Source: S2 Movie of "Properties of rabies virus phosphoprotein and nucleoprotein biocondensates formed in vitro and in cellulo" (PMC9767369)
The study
Rabies virus transcribes and replicates its genome in cytoplasmic viral factories called Negri bodies, which contain P, N and the viral polymerase. The authors study P and N in infected cells, in transfected cells, and as purified proteins in a test system without cells.

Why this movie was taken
It belongs to the cell-free part. Strep-tagged P, made in E. coli and purified, is at 20 µM in 3% PEG 8000 (a crowding agent), 125 mM NaCl, 20 mM Tris-HCl pH 7.5 (the methods section gives 5% PEG for such recordings). About 50 nM of the P carries the dye Cy3, so brightness reports where P is. No cells, N or RNA are listed in the mix. Single greyscale panel, time-lapse epifluorescence, 63x oil objective; the methods give one image every 5 s. No clock is printed; the time since mixing is not stated. Scale bar 5 µm.

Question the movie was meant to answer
How do the bright P-containing bodies behave over time, in position, shape, size and contact with one another, and what does that suggest about their physical state?

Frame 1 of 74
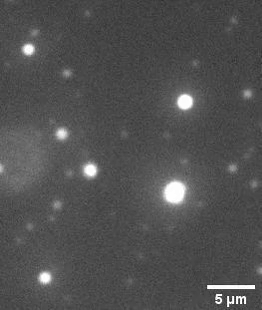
Rabies virus P is a dimeric, modular protein: long disordered stretches link a dimerization domain to a C-terminal domain that, in infected cells, binds the N-RNA template, while its N-terminal part binds the polymerase L and RNA-free N. In other work, Negri bodies behave like liquid organelles. Here P is alone with a crowding agent and salt, so the test is whether its own weak, multivalent contacts are enough to build a condensed phase, and whether that phase is liquid, gel-like or a solid aggregate.

P has already separated into two phases by this frame. Cy3-P is concentrated in discrete round bodies, the largest about 2 µm across and several others nearer 1 µm, scattered among many fainter specks; the dimmer medium between them presumably holds the remaining dilute P, though out-of-focus light also contributes. The smooth circular outlines suggest surface tension, as expected of droplets rather than branched aggregates, but the smallest bodies are too near the resolution limit for their shape to count. The broad haze at one edge is probably a large droplet out of focus, so the population extends in depth.

Roundness alone does not prove fluidity. The informative test is contact: liquid droplets should merge and relax to a larger sphere, whereas solid particles would stick and keep their shapes.

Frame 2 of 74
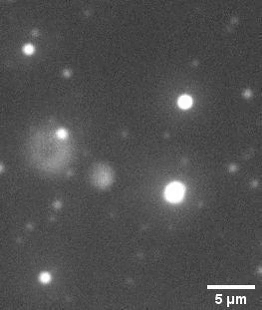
Some P droplets are suspended and mobile, while most stay put over this interval, nominally 5 s. The broad haze is now smaller, brighter and more sharply bounded, and lies a few micrometres further into the field. This supports the earlier reading of an out-of-focus droplet, now probably nearer the focal plane, not one that is shrinking.

A neighbouring, sharply focused droplet has been replaced by a wider, dimmer disc about 1.5 µm away. It has most likely moved out of focus rather than swollen or lost P, although an unseen encounter with another droplet cannot be excluded. Brownian motion could give steps of this size for a micrometre-scale droplet in dilute PEG, but both bodies shift roughly the same way, so flow may contribute.

The immobile droplets have probably settled on or near the glass. The haze now overlaps one of them, but only in projection: that droplet keeps its position and round outline, so fusion is not yet shown.

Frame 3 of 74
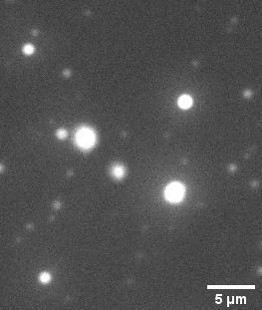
The two mobile P droplets have probably settled closer to the layer where the stationary ones lie. The haze is replaced by a compact, bright, round body about 2.3 µm across, as large as the biggest droplet in the field. The dim disc beside it has likewise tightened into a smaller bright body. Both were therefore most likely dense P droplets blurred by height, and neither needs to have gained or lost P.

They also travelled the same way again, the larger by nearly 4 µm and the smaller by about 1.7 µm. This repeated, shared direction now favours flow over Brownian motion alone. The larger one may have moved farther because it started higher, where flow past the glass is faster. Gravity could account for the descent, since protein-rich droplets are usually denser than the medium.

The large droplet now lies beside the small stationary droplet it overlapped in projection. A dark gap separates them and both remain round, so that overlap was not fusion.

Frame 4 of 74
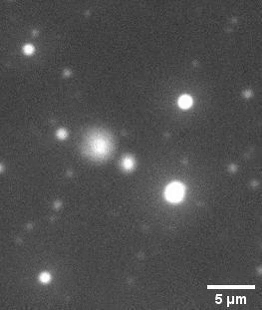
The two mobile P droplets are still suspended and have drifted closer together, from about 4.8 to 3.5 µm between centres, without visibly touching. The larger has spread into a dim, wide disc with a brighter core, most likely because it left the focal plane again rather than because P dissolved or dispersed. Its arrival in focus at the previous frame was therefore a passage through that layer, not lasting settling as I suggested. If the stationary droplets do rest on the glass, it has probably moved back away from it, so gravity is not simply pulling it down.

The pair share a sideways drift, but the larger moved about 1.7 µm and the smaller about 1.3 µm along diverging headings that narrow the gap. Weak flow plus Brownian motion now fits better than flow alone. The stationary small droplet is unchanged after its close neighbour left, so that near encounter produced neither adhesion nor fusion. Fluidity remains untested.

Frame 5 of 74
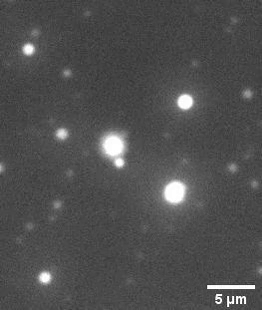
The two mobile P droplets have met, or nearly so. Their centres have closed from about 3.5 to 1.8 µm, and both have sharpened, so they now lie near the focal plane at similar depths. The larger is again compact and about 2 µm across, which confirms that its spread at the previous frame was defocus rather than loss of P.

They moved in opposite sideways directions, about 1.5 µm for the larger and 0.9 µm for the smaller. A shared flow cannot do that alone, so Brownian motion probably dominated this step, and my emphasis on flow needs weakening. PEG-driven depletion attraction acts only over nanometres, so it could hold touching droplets together but not draw them in from this distance.

Each droplet keeps its own round outline. The faint light joining them could be overlapping blur rather than a P-filled neck, so contact is likely but fusion is not shown. The stationary droplets are unchanged.

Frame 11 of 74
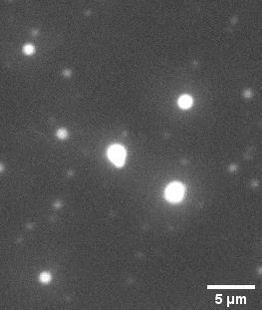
The two mobile P droplets have come together as one teardrop-shaped pair, and then stalled. The larger moved about 0.9 µm onto the smaller and lost its blurred halo, while the smaller stayed within about 0.1 µm of where it had been. This happened within one nominal 5 s interval. Over the next 25 s or so the pair neither drifted nor rounded up, so it has probably been caught on the glass, perhaps because the smaller droplet was already anchored.

The outline, about 2.5 by 2 µm, shows no dark gap, but this does not prove a P-filled neck, because saturation hides any internal boundary. Two round bodies with centres about 1.0 µm apart, the smaller one still at its old site, account for the shape. That spacing is close to what touching, or slightly overlapping, droplets of these sizes would give. A partly coalesced droplet pinned at its tip could look similar. Contact is therefore well supported; coalescence is unresolved.

In infected cells, Negri bodies that touch readily fuse and round up into a single sphere (PMC5498545). The persistent tip suggests incomplete fusion or none, pinning to glass, or a viscous or gel-like P phase. The other droplets keep their places.

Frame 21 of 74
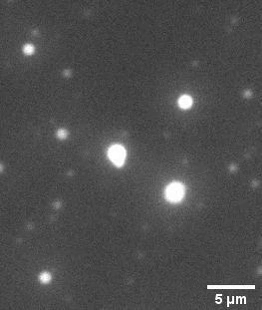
The joined P body has kept its teardrop shape for another 50 s or so, with its tip and broad end in the same places. Any smoothing of its flanks is too slight to separate from frame-to-frame variation. This weakens slow, purely viscous fusion as the explanation: if P had flowed into a smooth neck within one 5 s interval, the remaining rounding should not then take more than a minute. More likely, the smaller droplet is pinned to the glass, the two are touching or overlapping without full fusion, or the P network resists flow as a gel would. An isolated pair cannot decide between these.

The other droplets hold their positions and sizes, as expected if they are attached to the surface. The large ones do not visibly grow at the expense of the faint small ones, so exchange of P through the dilute phase is too slow to alter sizes on this timescale. Their immobility now limits further contacts, and so further tests of fluidity.

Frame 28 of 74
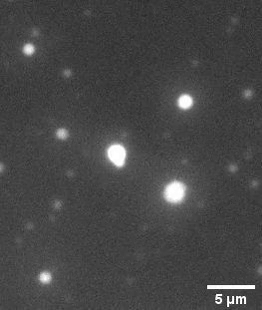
The touching P pair is still not relaxing toward a sphere: after another 35 s or so, nearly two minutes since contact, its narrow end sits where it did and projects as far. The shape is still accounted for by two round bodies about 1.0 µm apart, whereas a continuous P-filled neck should by now have been broadened by surface tension. This leans toward two droplets touching or partly overlapping in depth, although a gel-like P network or pinning to the glass would also hold the shape.

The stationary droplets are losing Cy3 signal together. Compared with just after the pair met, those dim enough to measure are down by about 12-18%, while the width of the small ones has scarcely changed. Photobleaching by repeated exposure is the likeliest cause, since dissolving droplets should shrink; loss of P cannot be excluded from brightness alone. A further one-step drop affects the medium too, at the end of this interval. It is probably a change in illumination or display, and it makes bright outlines look slightly tighter without any change in P.

All stationary droplets keep their places, and no new contact occurs. They are probably surface-bound, so their stillness says little about whether P inside them is fluid.

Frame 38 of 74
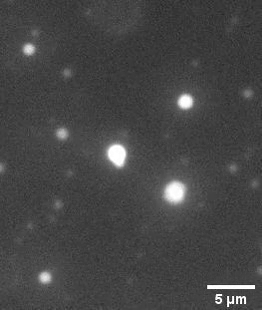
A new suspended P droplet has probably arrived above or below the settled layer. A very faint, wide haze, roughly 5-6 µm across, emerges at the top edge over the last nominal 10 s of this interval. By analogy with the droplet that drifted in at the start, this is most likely a compact body far out of focus, not a large dilute P phase. A second faint blur, at the opposite edge in the last frame, suggests that it is not the only visitor. The true size of neither can be read from its blur. If one comes down near a surface-held droplet, it could provide a second contact test.

The touching pair keeps its teardrop outline for another 50 s or so, more than two and a half minutes after contact, with the spacing of its two parts unchanged. Pinning, a gel-like network, and contact or partial overlap without fusion all remain possible. The other droplets hold their places, without visible fusion or coarsening, while their Cy3 signal keeps declining slowly.

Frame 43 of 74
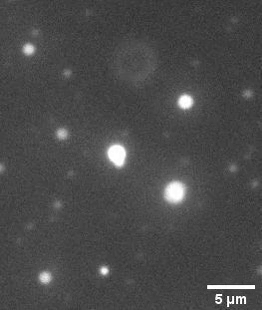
Suspended P droplets are still drifting through the settled layer. The haze at the top has stayed in view throughout this interval as a very faint disc about 7-8 µm wide, sometimes partly outside the field. In the last nominal 5 s it tightens into a brighter ring about 5 µm wide. The continuous track makes it most likely one droplet approaching focus; the dark centre is probably defocus, not a hollow P shell.

A second droplet, compact and under 1 µm wide, comes into sharp focus about 4 µm from a surface-held one, then moves about 3 µm, mostly away from it, within a nominal 5 s. A faint, broad blur lay close to its site in the preceding frames, so it most likely moved into focus from another depth. Its neighbour does not shrink, and budding or local nucleation is unlikely. Brownian motion in dilute PEG could give such a step, with or without flow.

Neither newcomer has touched another droplet. The first pair keeps its tip about three minutes after contact, so the physical state of P remains unresolved.

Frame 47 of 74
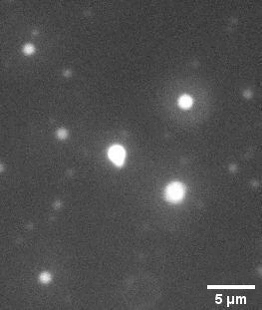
A suspended P droplet now hovers above or below a surface-held one in projection, without evidence of fusion. The faint ring most likely was this droplet out of focus: it tightens into a bright, round body about 1.3 µm across, then blurs to a disc and a ring again. Its P is therefore probably not dissolving and re-forming; the droplet is crossing the focal plane. Its sideways steps, about 1.5 to 3.5 µm per nominal 5 s, reverse direction, which favours Brownian motion over steady flow. By the end, a halo roughly 5 µm wide surrounds the stationary droplet, whose size and sharp edge are unchanged. A height difference explains this better than P spreading from it or a merger.

The small newcomer has left the focal layer; a very faint blur a few micrometres away could be it. The joined body remains teardrop-shaped, so fluidity is still undecided.

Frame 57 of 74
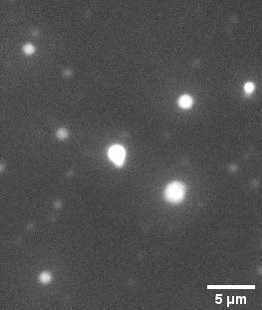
A suspended P droplet first passes close to one surface-held droplet without joining it, then stops against another. After hovering over or under its neighbour, the droplet comes into sharp focus beside it, at the same depth, with centres about 2.3 µm apart and a dark gap between them. Both stay round, and the mobile one moves on by 2.6 µm within the next nominal 5 s. This near miss shows no adhesion, but the surfaces were not in visible contact.

Slightly blurred again, the droplet then moves about 2.3 µm onto a faint stationary one, becoming sharp and bright, about 1.2 µm across. It has not moved for about 35 s. The faint droplet still shows as a dim tail at its old site, about 0.7 µm from the bright centre and about as bright as before, so its P has not visibly been drawn into the newcomer. Arrest supports adhesion, to the droplet, to the glass or to both. Whether an internal P network, pinning or lack of fusion prevents rounding is still open; a droplet merely landing alongside is also possible.

The first pair keeps its teardrop shape more than four minutes after contact.

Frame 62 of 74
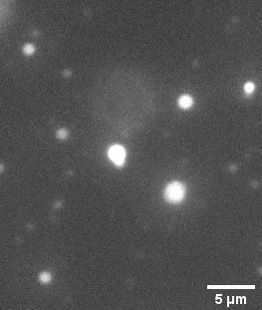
Two more suspended P droplets have probably drifted over or under the settled layer, so the solution still supplies mobile droplets several minutes into the recording. One emerges gradually: a very faint blur some 8-9 µm wide becomes visible over the preceding nominal 15 s, drifts inward, and tightens to a disc about 7 µm wide in the last step. This is how a compact droplet far from focus would look as it approaches. A brighter haze enters at the upper corner only in the last step. The two therefore did not arrive together, and nothing here calls for a shared flow. P spreading out of the first pair is unlikely: the disc is centred about 5 µm away, and that pair keeps its shape.

Neither contact pair has progressed. The first keeps its teardrop shape more than four and a half minutes after contact, and the second keeps its dim tail after about a minute. Lasting contact without rounding now holds in both, but pinning, a gel-like P network and absent or incomplete fusion remain indistinguishable.

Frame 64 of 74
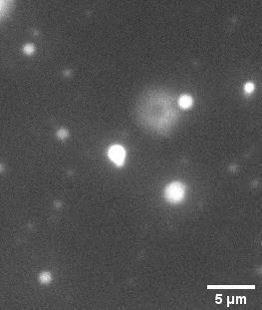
A suspended P droplet is approaching the settled layer and may provide a third contact test. The faint disc narrows from about 6.5-7 to 4.5-5 µm and brightens over two nominal 5 s steps, as a compact droplet would when nearing the focal plane; P condensing from solution there is a less likely reading. This supports the earlier defocus interpretation. Its dim centre is probably also defocus, not a hollow P shell.

The droplet moves about 2 µm and then 1.5 µm sideways, both steps toward a surface-held droplet now roughly 3 µm away in projection. Its blur reaches that neighbour, which stays round and unchanged, so contact is not shown. Two steps in line could be weak flow or chance. The corner haze dims, then brightens while this droplet steadily sharpens, which gives no support for a shared vertical flow.

Neither joined pair rounds up, so the physical state of P remains unresolved.

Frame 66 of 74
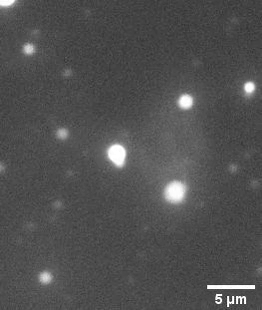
The suspended P droplet misses its surface-held neighbour and leaves the focal layer, so the third contact test I anticipated does not happen. Its disc first tightens and brightens a little more while shifting about 1 µm, now away from that neighbour. One nominal 5 s step later, only a very faint haze, roughly 7 µm or more across, lies between two stationary droplets. Most likely the compact droplet moved in depth, because dissolving would need a sudden loss of stability that no other droplet shows. Both stationary droplets stay round and unchanged, so neither has visibly fused with it. The reversal in heading favours Brownian motion over the weak flow I considered.

The corner haze has meanwhile sharpened into a bright body cut by the field edge, confirming that it was a defocused droplet. One droplet gains focus as the other loses it, as independent motion would allow.

Neither joined pair has rounded up, the first after about five minutes. Mobility in solution therefore says nothing new about fluidity inside P droplets.

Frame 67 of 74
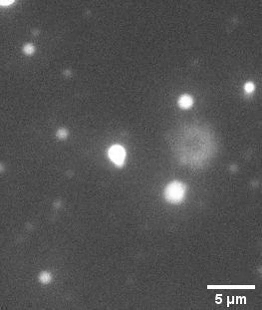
The suspended P droplet is probably coming back toward the settled layer after moving away in depth. The faint haze, about 7 µm wide, has contracted within one nominal 5 s step into a more distinct disc of about 4.5 µm with a slightly dim centre, as expected of a compact droplet moving nearer to focus. This supports the earlier reading that its P had not dissolved, although a different droplet entering from another depth cannot be ruled out. Reversing direction in depth also fits Brownian motion better than steady sinking or flow.

My statement that the third contact test would not happen was premature. The droplet now lies between two surface-held neighbours, each about 5 µm away centre to centre, and both stay round and unchanged, so there is still no contact.

The corner droplet barely moves in this step, too briefly to show attachment. Neither joined pair rounds up.

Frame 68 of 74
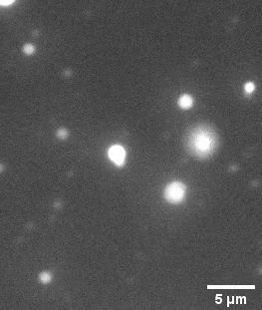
The suspended P droplet has moved much closer to the focal plane and is now recognisable as a compact, P-dense body. Within one nominal 5 s step, its dim-centred disc of about 4.5 µm gave way to a bright core under 2 µm across inside a halo of about 3.5 µm. Light from the same P, gathered into a smaller area, explains this better than P condensing from solution, since no other droplet grows or brightens. The dim centre was therefore probably defocus, not a hollow shell. The remaining blur makes the core only an upper estimate of droplet size.

The droplet moved less than 1 µm sideways, still about 4.6 µm from one surface-held neighbour and nearly 6 µm from the other. It approached their depth, not their edges, so contact remains untested; Brownian motion is a sufficient explanation.

The corner droplet again holds its place, as attachment would allow. Both joined pairs keep their shapes, leaving P's physical state unresolved.

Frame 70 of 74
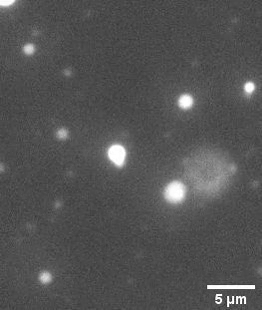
The suspended P droplet has again left the focal layer without touching a surface-held neighbour. Within one nominal 5 s step its bright core gave way to a disc about 4 µm wide, and by the next it is a fainter, ring-like disc of roughly 5 µm. Having just been seen as a compact body, it is most likely defocused, not dissolving or swelling.

The droplet first shifted about 0.7 µm sideways, then nearly 4 µm in the opposite sense. That second step is large for diffusion of a micrometre-scale droplet in PEG, so a brief flow may have helped; calling Brownian motion sufficient was too confident.

Its blur now reaches the edge of a large stationary droplet and covers a faint small one. Both keep their positions, and the large one stays round, so this is overlap in projection, not fusion.

Neither joined pair rounds up, leaving fluidity unresolved.

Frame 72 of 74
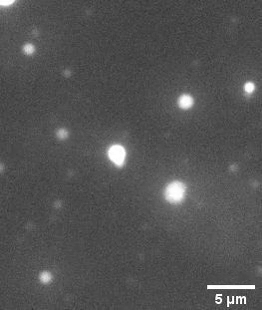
The suspended P droplet has left the focal layer again without visibly joining a neighbour. Its ring-like disc first shifts only about 0.5 µm, away from the large stationary droplet, so the preceding 4 µm step was not part of a sustained flow. One nominal 5 s step later the disc is gone, and only a very faint, broad haze remains several micrometres away, which may be the same droplet deeper out of focus or a different one. Movement in depth still explains this better than dissolution.

Uptake by the large droplet is unlikely, because it keeps its position, size and round edge, though a small gain in volume could escape notice. The faint small droplet reappears unchanged where the blur had covered it, confirming that they overlapped only in projection.

The first joined body keeps its tip about five and a half minutes after contact, and the second pair keeps its tail after nearly two. Adhesion without rounding is the persistent result, but it cannot separate pinning, a gel-like P network and incomplete fusion.

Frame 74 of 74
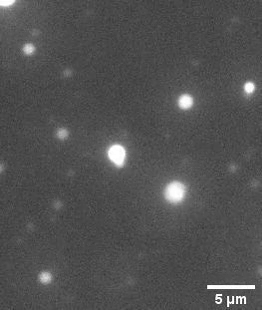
The P droplets held near the glass end the recording in the same places and shapes, while the broad haze weakens, most likely as its suspended droplet drifts deeper out of focus. No stationary droplet grows as it goes, so uptake is not indicated. Another faint, ring-like blur, about 5 µm wide, appears in the last frame well away from it, so mobile droplets are still passing. The corner droplet has kept its place for about 40 s, which makes surface attachment likely.

Over about six minutes, P with crowder and salt, without N or RNA, remains in compact, mostly round bodies, as weak P-P contacts driving phase separation would predict. The dimmer stationary droplets have lost about 30-37% of their Cy3 signal with little change in width, which points to photobleaching more than to dissolution.

Both pairs keep their tails. In each, the smaller partner is still at its original site and its spacing from the larger has not shortened, so neither pair demonstrates coalescence; overlap in depth is possible. The movie is compatible with liquid-like droplets pinned to glass, but also with a viscous or gel-like phase. Photobleaching recovery, or fusion away from surfaces, would test this.

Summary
Purified rabies virus P, with PEG and salt but no listed N or RNA, was already phase-separated when recording began. Weak, multivalent P–P contacts probably hold Cy3-P in compact, mostly round bodies up to about 2 µm across. Most stayed put throughout, probably held on the glass, while others moved in suspension and passed through focus.

Two mobile bodies approached over the first 20 s and met at about 25 s. Within one 5 s interval they formed a teardrop, about 2.5 by 2 µm, which stopped moving and kept its tip until the end, at about 6 min (365 s). Its shape fits two round bodies about 1.0 µm apart throughout. From about 180 s further bodies crossed the field. One passed over or under a stationary body at about 230 s and lay in focus 2.3 µm from it at 235 s, without joining it. At about 245 s it stopped against a faint stationary body, whose dim tail persisted at its old site. Later visitors, from about 290 s, caused no visible fusion, although one, cut by the field edge, stayed put from about 325 s. No body visibly grew at another's expense, and the stationary bodies dimmed gradually.

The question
Partly. P bodies are round (frame 1), and the suspended ones move several micrometres per interval, with reversals that suggest Brownian motion, perhaps with occasional flow (frames 2–5, 43–50, 62–72). Two contacts ended in arrest (frames 5–11, 49–57). In neither pair did the outline become a sphere, and in both the smaller partner stayed at its original site (frames 11–74, 50–74). Coalescence is therefore not demonstrated here; pinning to glass, a viscous or gel-like P network, or overlap in depth could each explain the lasting shapes. Passing overlaps and the near miss (frames 47, 48, 70) are not failed fusions. Roundness favours droplets over branched aggregates. In the companion fusion recording of the same mix, mobile P bodies merged and became nearly round, but the last joined body stayed elongated once it stopped moving. This supports a fluid phase whose rounding is hindered when held, but this movie alone does not prove liquidity.

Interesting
1. Mobile bodies stopped when they met a partner. The second met one already stationary; in the first pair the smaller body held its place as the larger arrived. Surface adhesion may therefore compete with fusion and rounding; contact with glass can alter condensate properties (PMC11145189). Confidence: moderate for arrest, low for cause. Test: repeat on passivated glass, with z-stacks or optical-tweezer fusion in solution.

2. Large and small P bodies coexisted for six minutes without visible coarsening. Exchange through the dilute phase may be slow, or interfacial tension low. Confidence: high for no visible coarsening, low for mechanism. Test: record for hours, and bleach whole droplets and parts of droplets to separate exchange from internal mixing.

3. The dimmer stationary bodies lost about 30–37% of their Cy3 signal while keeping their places, with little change in the width of the small ones. Saturation hides the loss in the largest. Bleaching with little replacement of Cy3-P is likely; loss of P is possible, and focus drift is less likely. Droplets arriving late were not clearly spared: the second-pair newcomer faded by roughly 10%, much as its neighbours did over the same period. Confidence: high for fading, moderate for bleaching. Test: vary the light dose, use unsaturated exposures, and track unlabelled P by a contrast such as phase.

